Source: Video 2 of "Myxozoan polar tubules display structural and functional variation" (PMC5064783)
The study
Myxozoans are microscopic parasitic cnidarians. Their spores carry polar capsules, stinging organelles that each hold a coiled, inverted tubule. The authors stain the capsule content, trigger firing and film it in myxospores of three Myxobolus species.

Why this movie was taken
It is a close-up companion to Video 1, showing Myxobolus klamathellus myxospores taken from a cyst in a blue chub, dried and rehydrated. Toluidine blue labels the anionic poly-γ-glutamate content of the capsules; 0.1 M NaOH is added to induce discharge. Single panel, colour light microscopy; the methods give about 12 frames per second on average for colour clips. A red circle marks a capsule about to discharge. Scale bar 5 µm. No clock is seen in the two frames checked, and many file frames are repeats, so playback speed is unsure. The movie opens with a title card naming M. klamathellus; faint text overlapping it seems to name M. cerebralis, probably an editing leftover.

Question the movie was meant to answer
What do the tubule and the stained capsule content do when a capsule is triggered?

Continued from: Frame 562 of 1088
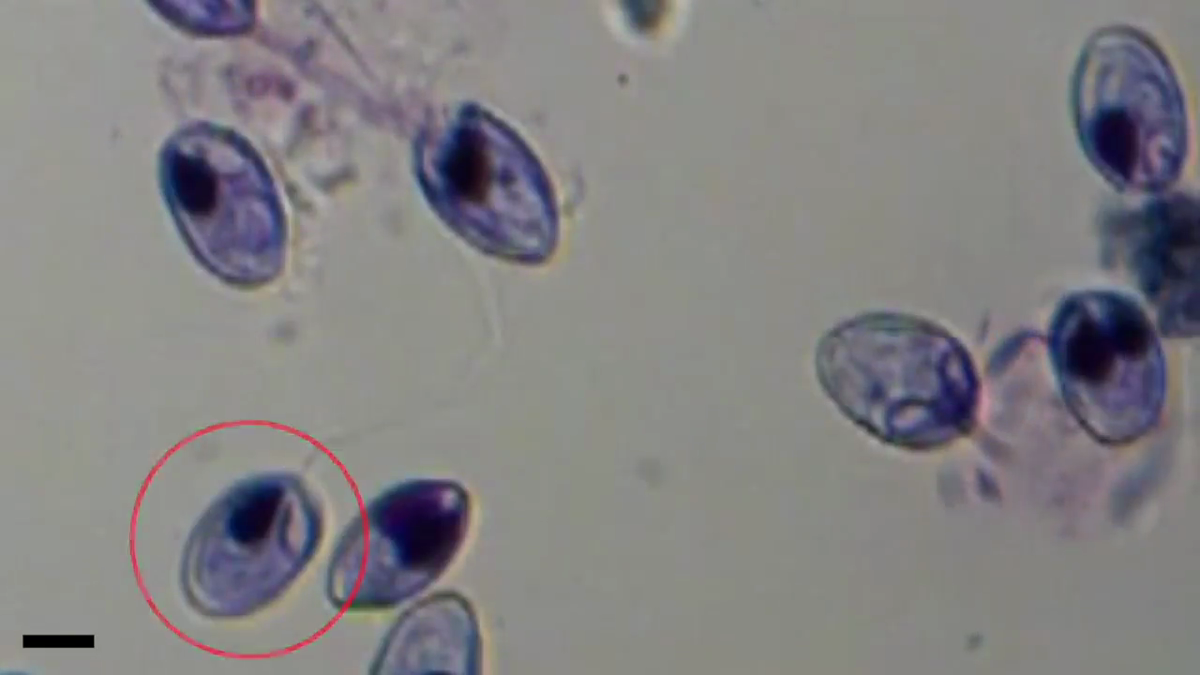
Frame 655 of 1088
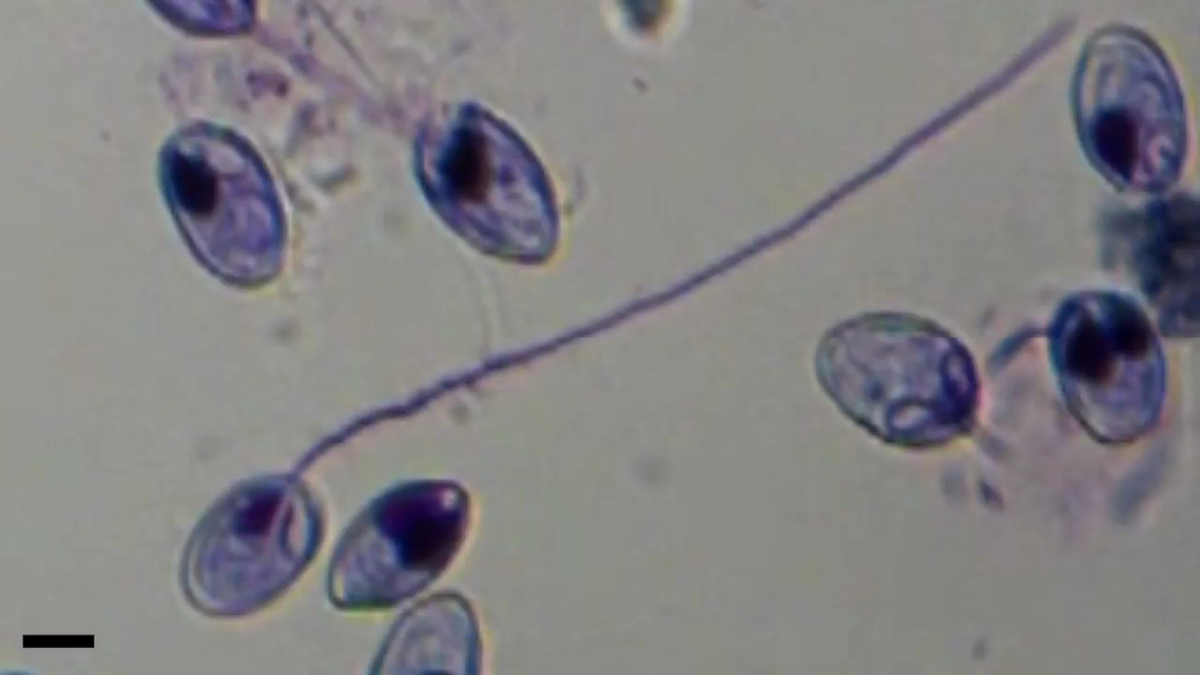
The marked capsule discharges: its tubule everts almost at once, while poly-γ-glutamate leaves partly during eversion and partly afterwards. The tubule is absent in one original exposure, about 44 µm long in the next and about 67 µm in the one after; its length then stays nearly constant at 66–67 µm. The capsule keeps roughly two-thirds of its stain at 44 µm, a little over half at full length and about half by the end of the interval. Stored pressure probably powers eversion, with hydrating polymer swelling into the lumen, consistent with staining along the whole shaft. The stained mass shrinks in outline as well as paling, so the capsule wall may also be recoiling; *Hydra* capsules lose about half their size on firing (PMC4321713).

Later, small stained tufts and a granule appear beside the shaft, about 15 µm from the apex, with no cloud visible at the tip. This favours lateral leakage through pores or alkali-weakened wall, but the older pale thread meets the shaft near there, so attached material is also possible.

That thread's stretch near the marked spore is no longer distinguishable, probably hidden or displaced by the tubule. Neighbouring capsules stay loaded.

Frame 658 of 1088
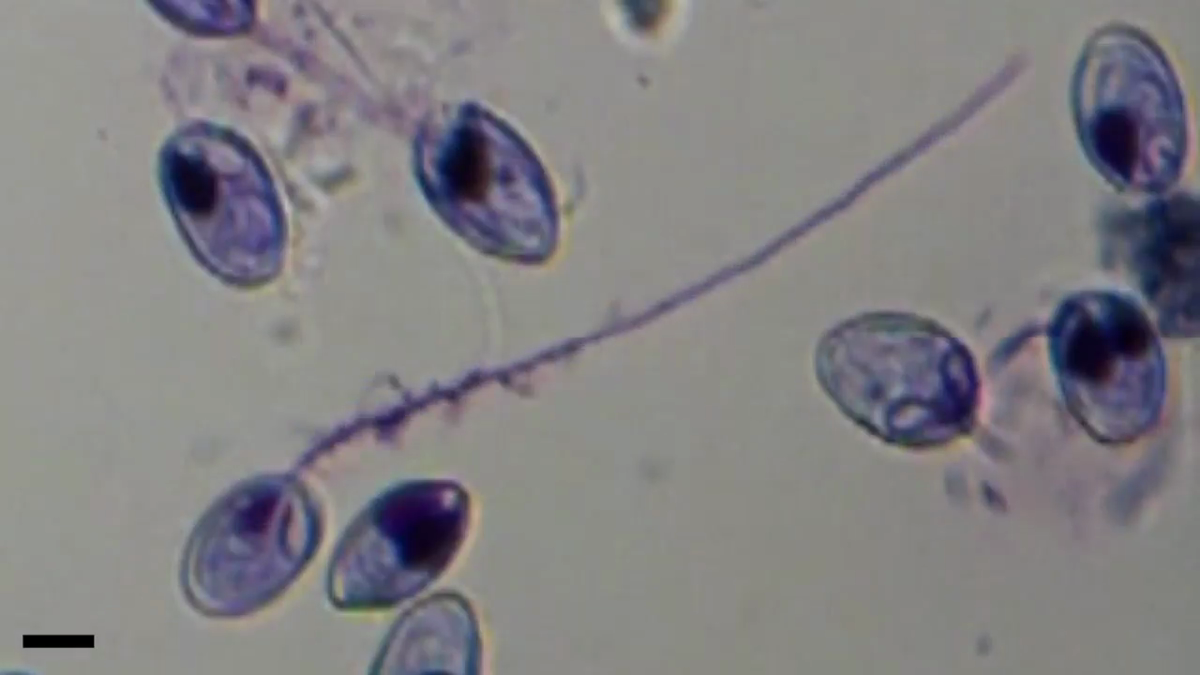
The tubule wall now lets poly-γ-glutamate out at several places at once. Stained tufts and a small looped strand appear on both sides of the proximal shaft, about 3 to 26 µm from the apex, in what looks like a single step, so probably within one original exposure. No cloud forms at the tip, which argues against release mainly through an open end. Tufts well away from the crossing with the old pale thread make material attached to that thread a weaker explanation. Pores or alkali-weakened spots that give way under pressure are likelier, with the polymer swelling into sticky strands outside.

The tubule's visible length falls from about 66 to 62 µm while it stays nearly straight, and much of the shaft beyond the tufts pales without becoming thinner, as if its lumen were losing polymer. Leakage upstream probably lowers the pressure and lets the elastic wall recoil, though tip defocus could contribute. The capsule still holds roughly a third of its original stain, so polymer escapes well before the capsule is empty.

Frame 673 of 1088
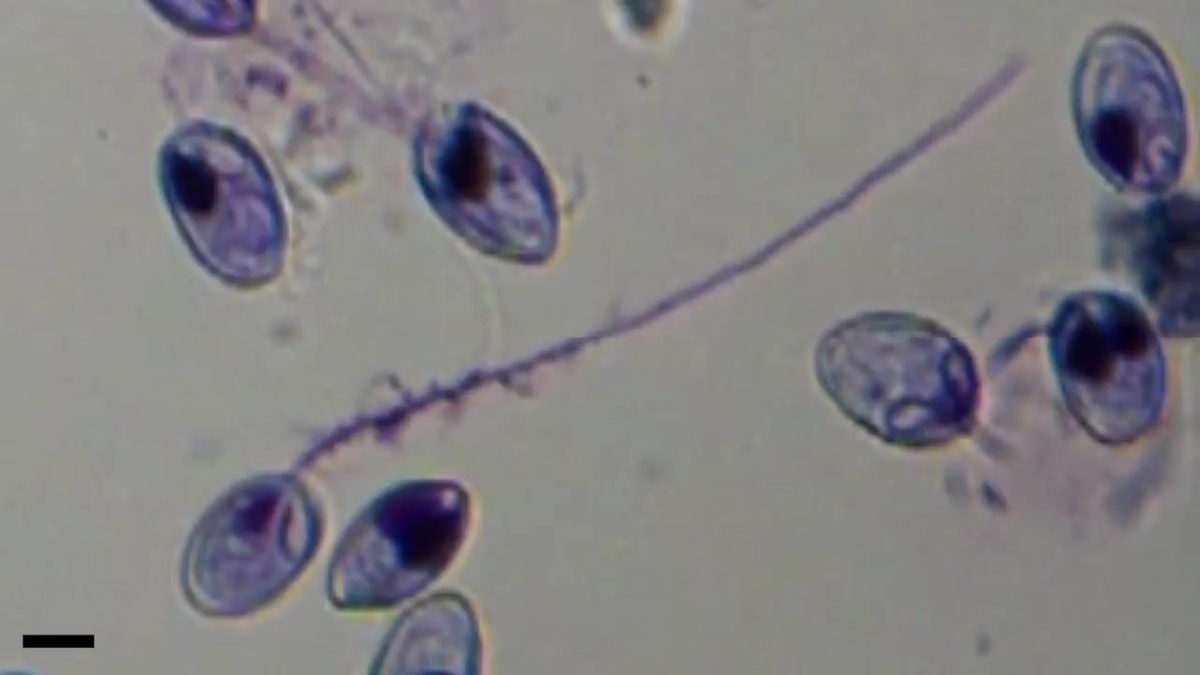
The discharging capsule shows no visible change here. Its tubule stays about 62 µm long, the tufts and loop of escaped poly-γ-glutamate keep their shapes along the proximal shaft, and roughly a third of the original stain is still in the capsule. This is probably one original exposure repeated at quarter speed, so the stillness is not evidence that pressure has equalised or that leakage has paused.

The same sampling limits my last note: the tufts' apparent single step, and the tubule shortening with it, could be gradual changes that fell between two exposures, roughly a tenth of a second apart, so simultaneous failure of the wall is not established. Release along the shaft while polymer remains in the capsule still holds.

The neighbouring loaded capsules, including the two-lobed pair, also stay primed, and the material outside the emptied spore does not disperse further.

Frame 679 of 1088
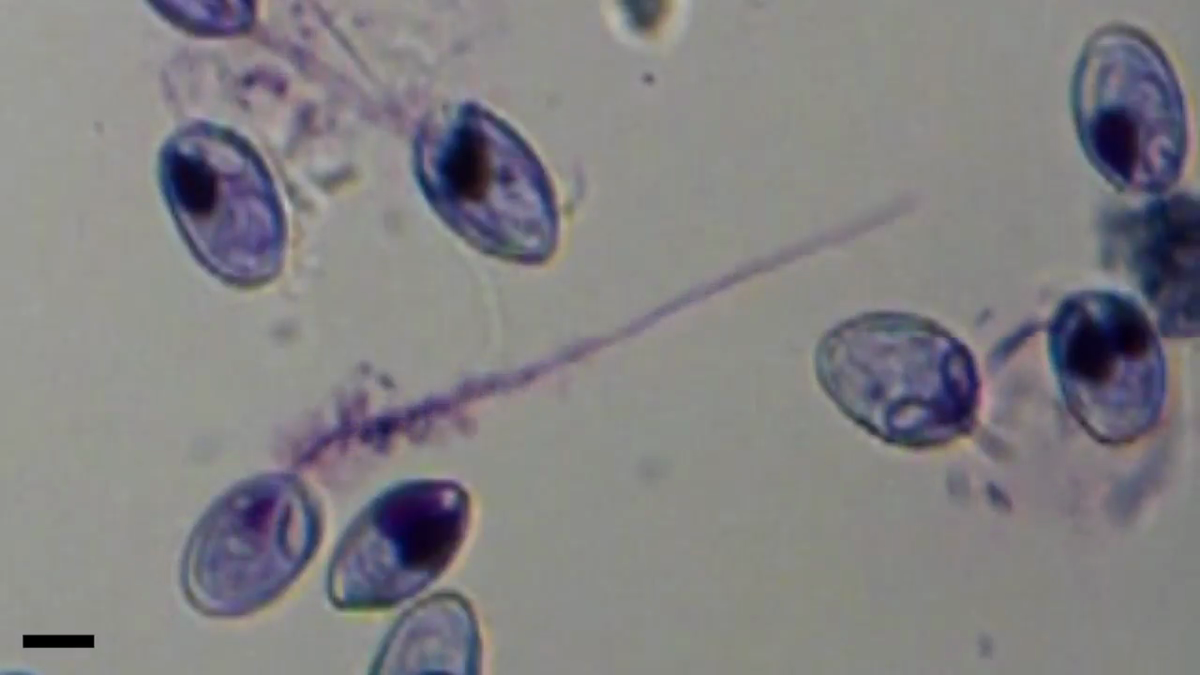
The tubule contracts along its length while the poly-γ-glutamate around it swells and disperses. In a single step, probably one original exposure, its visible length drops from about 62 to 49 µm, and both then hold still. The outer tufts move toward the apex in roughly the same proportion, from about 25 to 20 µm and from 17 to 12–13 µm if they are the same tufts. Defocus of the tip would not shift them, so elastic recoil of the wall as pressure falls now looks likelier, although tilting could still contribute. In *Hydra*, the elastic protein Cnidoin is built into nematocyst tubules as well as capsule walls (PMC4321713); whether this species has such a protein is not known here.

The escaped polymer loosens into a diffuse cloud around the proximal 10–15 µm, densest near the spore apex, and the small loop gives way to separate granules. This fits hydration of sticky strands, perhaps with some further leakage. The distal shaft pales with no cloud at its tip, so release remains mainly lateral, although some polymer near the apex could be leaving around the tubule's base.

A stained remnant, about a fifth of the original, stays in the capsule, and the neighbouring capsules remain loaded.

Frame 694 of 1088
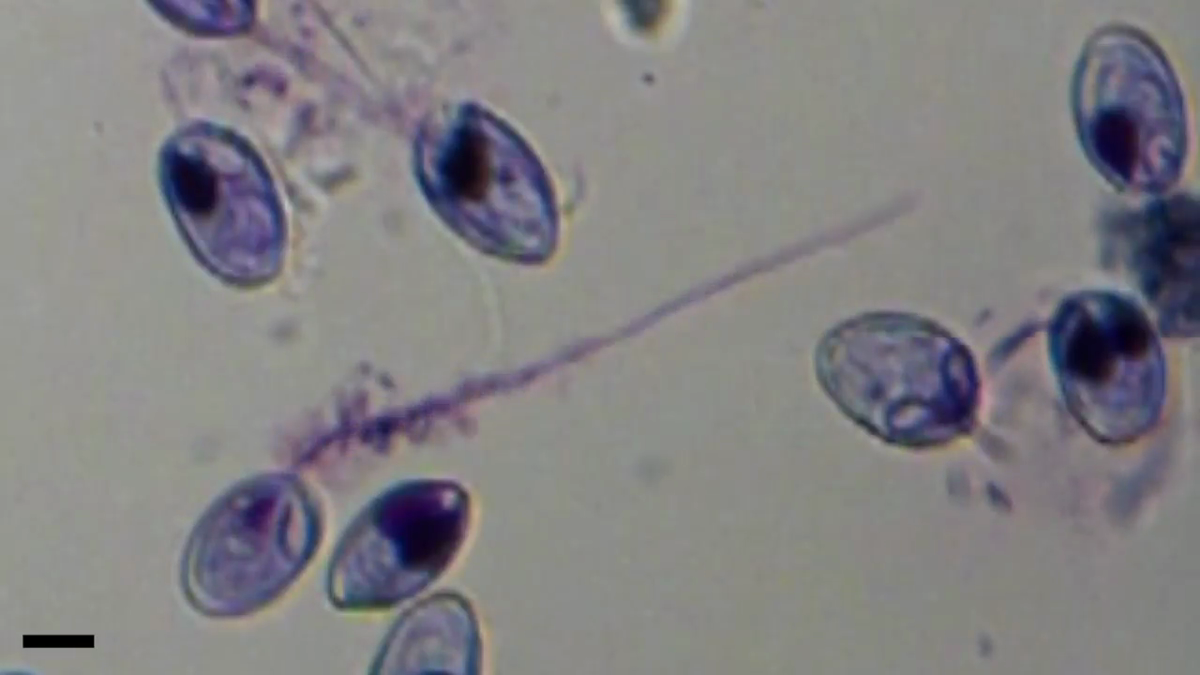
The discharging capsule does not visibly change: its tubule stays about 49 µm long, and the cloud of escaped poly-γ-glutamate around the proximal shaft neither spreads nor thins. This is probably again one original exposure held at quarter speed, so it cannot show that recoil or leakage has stopped.

The held state does show how the polymer is distributed. A stained remnant sits in the capsule, staining is strongest in and around the first 10–15 µm of the tubule, and it fades gradually toward a tip with no cloud. That gradient fits polymer being lost through the proximal wall before much reaches the far end, though a thinner or defocused distal shaft would also look paler.

Neighbouring capsules remain loaded, including the two-lobed pair, so escaped content from this capsule has not visibly set off the spore lying beside it.

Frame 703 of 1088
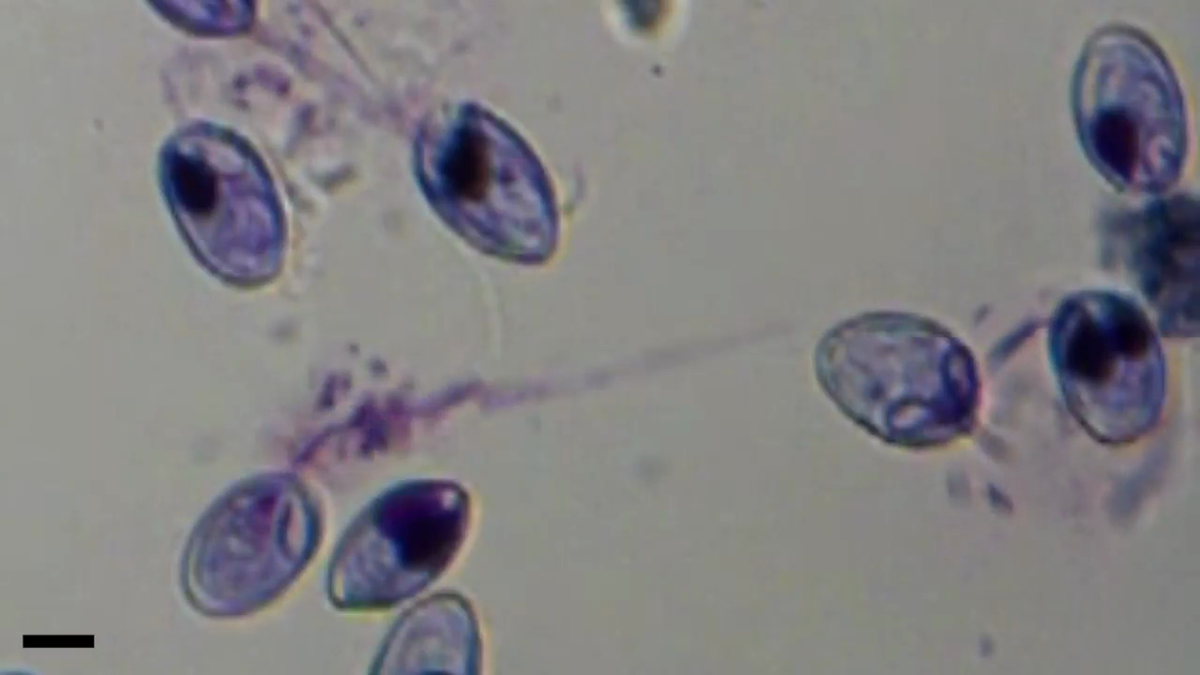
The tubule loses turgor: it shortens again and its once straight shaft buckles. In one step, then held, its visible length drops from about 49 to 37 µm, a kink forms about 14 µm from the apex, and the distal part swings, broadens and pales. A pressurised tube resists bending, so buckling fits falling pressure with elastic recoil of the wall, and a wall that shortens should also thicken. The kink lies near the older pale thread, however, so snagging there could also have bent it. Defocus may exaggerate the broadening and the loss at the faint tip, but the first showing, where a sharper tubule later measured 25–30 µm, supports real contraction.

The escaped poly-γ-glutamate is separating from the shaft. Tufts on one side detach as granules, while others gather into a ragged clump about 6–7 µm from the apex, probably carried together as the tubule shortens. A small stained remnant persists in the capsule without visibly re-extending the tubule. The adjacent spore stays primed.

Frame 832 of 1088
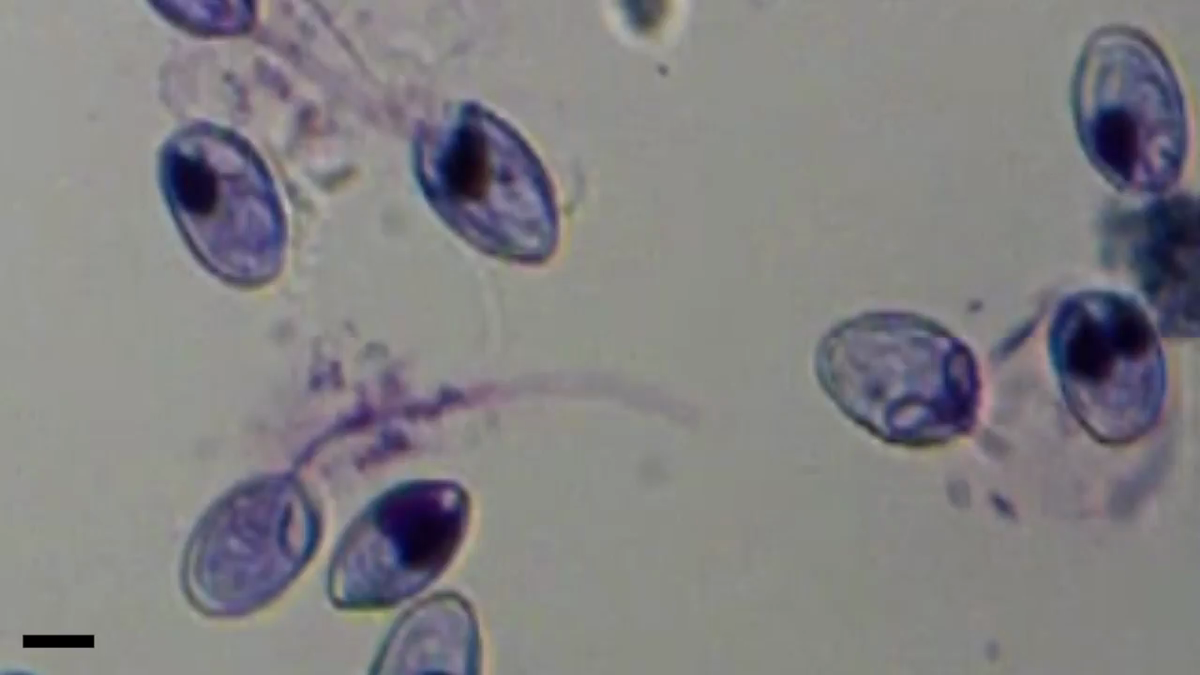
The capsule finishes emptying while its tubule approaches a relaxed length. Visible length falls from about 37 to 31 µm early in the interval and then barely changes, while the distal half slowly bends into a smooth curve. A quick shortening followed by a plateau fits elastic recoil running down as pressure is lost. The kink straightens soon after it formed, so it was a transient buckle or a brief snag rather than lasting damage.

The stained remnant in the capsule fades over the first part of the interval and is gone by the middle, without re-extending the tubule. The last poly-γ-glutamate probably seeped out or dissolved at low pressure.

Outside, the ragged clump separates from the shaft and lies beside it, while some granules pale and the haze thins, through dissolution or dye loss. Beads of stain remain along the proximal 14 µm, so polymer still clings to the wall or marks leak sites. The adjacent spore stays primed.

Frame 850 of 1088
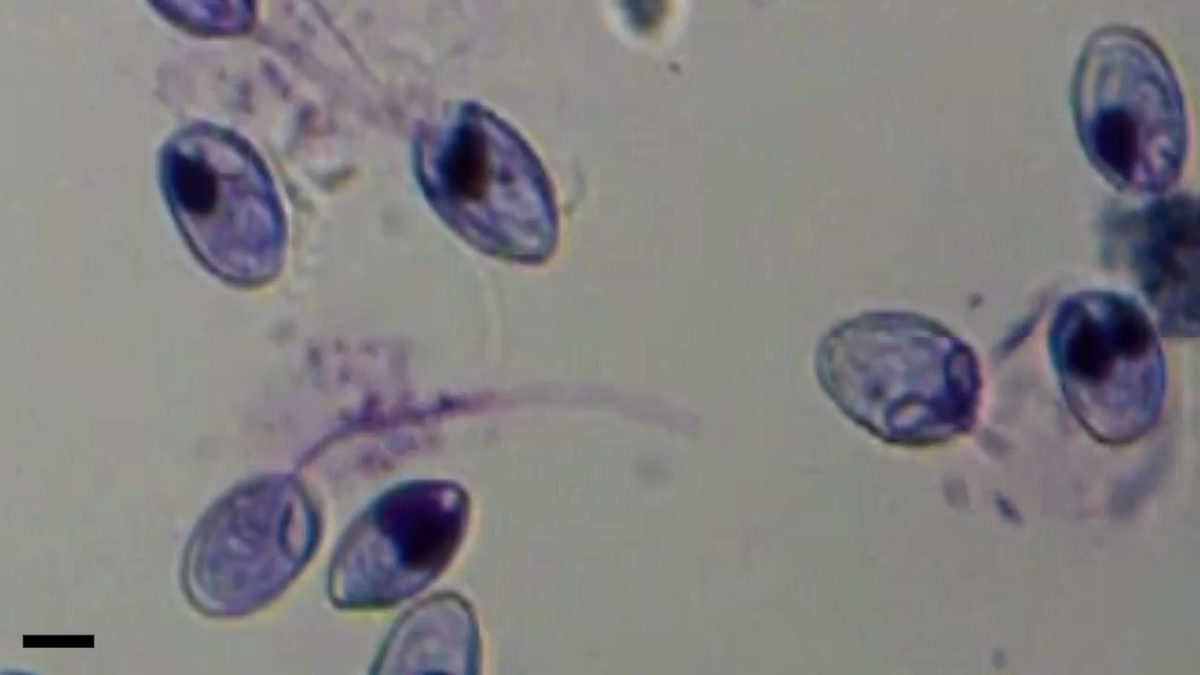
The poly-γ-glutamate outside the tubule is loosening and spreading while the tubule itself stays at rest. The clumps on either side of the shaft hold their form at first, then break into small, paler granules, and a faint stained haze fills the space between them. Haze replacing the clumps fits hydration and dissolution better than dye loss alone, especially as the nearby shaft stays stained. Video compression may have bunched a gradual change into one jump, so its speed is uncertain.

The tubule keeps its curve and its length of about 31 µm, so recoil has paused or nearly finished. Its proximal beads also persist, suggesting that polymer held in or on the wall dissolves more slowly than free clumps.

Clumps outside the spore with two emptied capsules barely change meanwhile, but the interval spans only one or two original exposures. The haze there has thinned since before this capsule fired, so released polymer clearing slowly remains the better reading, with some debris possibly mixed in. The adjacent spore stays primed.

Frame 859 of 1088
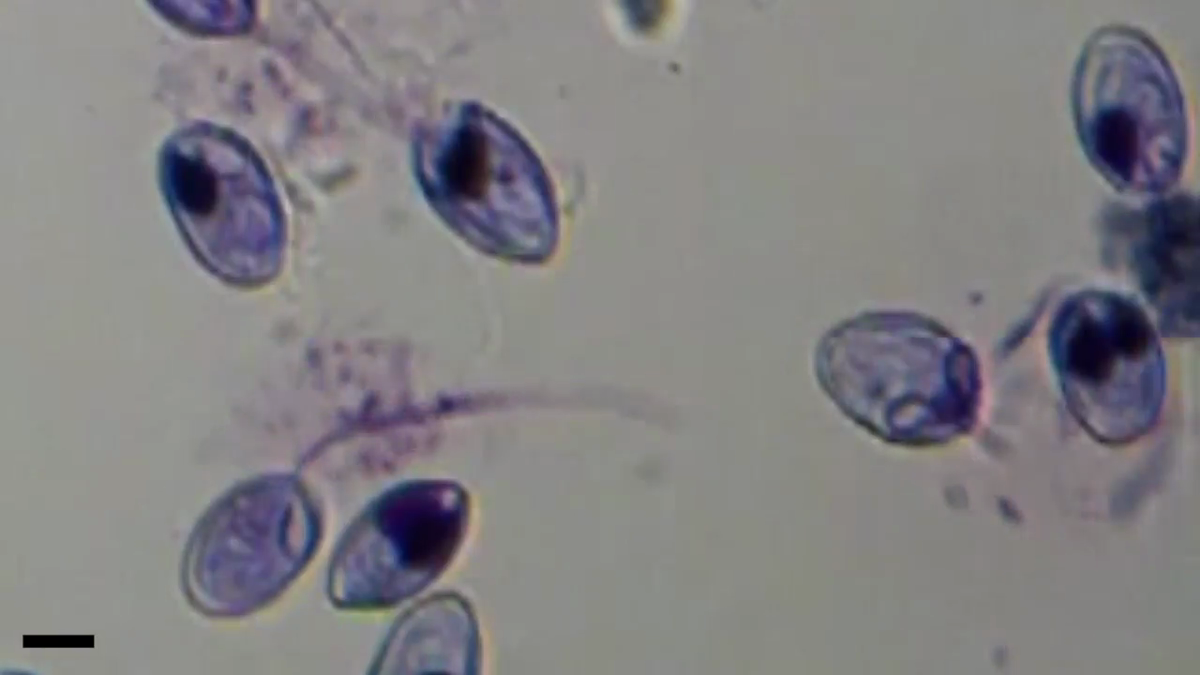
The spent tubule still slackens slightly, and the poly-γ-glutamate already released keeps breaking up. The clump between the shaft and the primed neighbouring spore separates into finer granules, as expected if swollen polymer is losing cohesion and drifting apart. The change is small, and part of it may be image sharpening after compression. The beads on the proximal shaft stay in place, which again suggests polymer trapped in or stuck to the wall.

The tubule's base does not move, but its distal half flattens out of its curve: the tip rises by about 2 µm, away from the primed neighbour, and visible length falls from about 31 to 29 µm. The distal shaft pales at its end without becoming thinner. With the capsule empty, a last release of wall strain, fluid movement or a slight tilt could each explain so small a shift, and a soft-edged tip leaves the shortening uncertain.

The adjacent spore and the two-lobed pair remain loaded, so released content still has not triggered them.

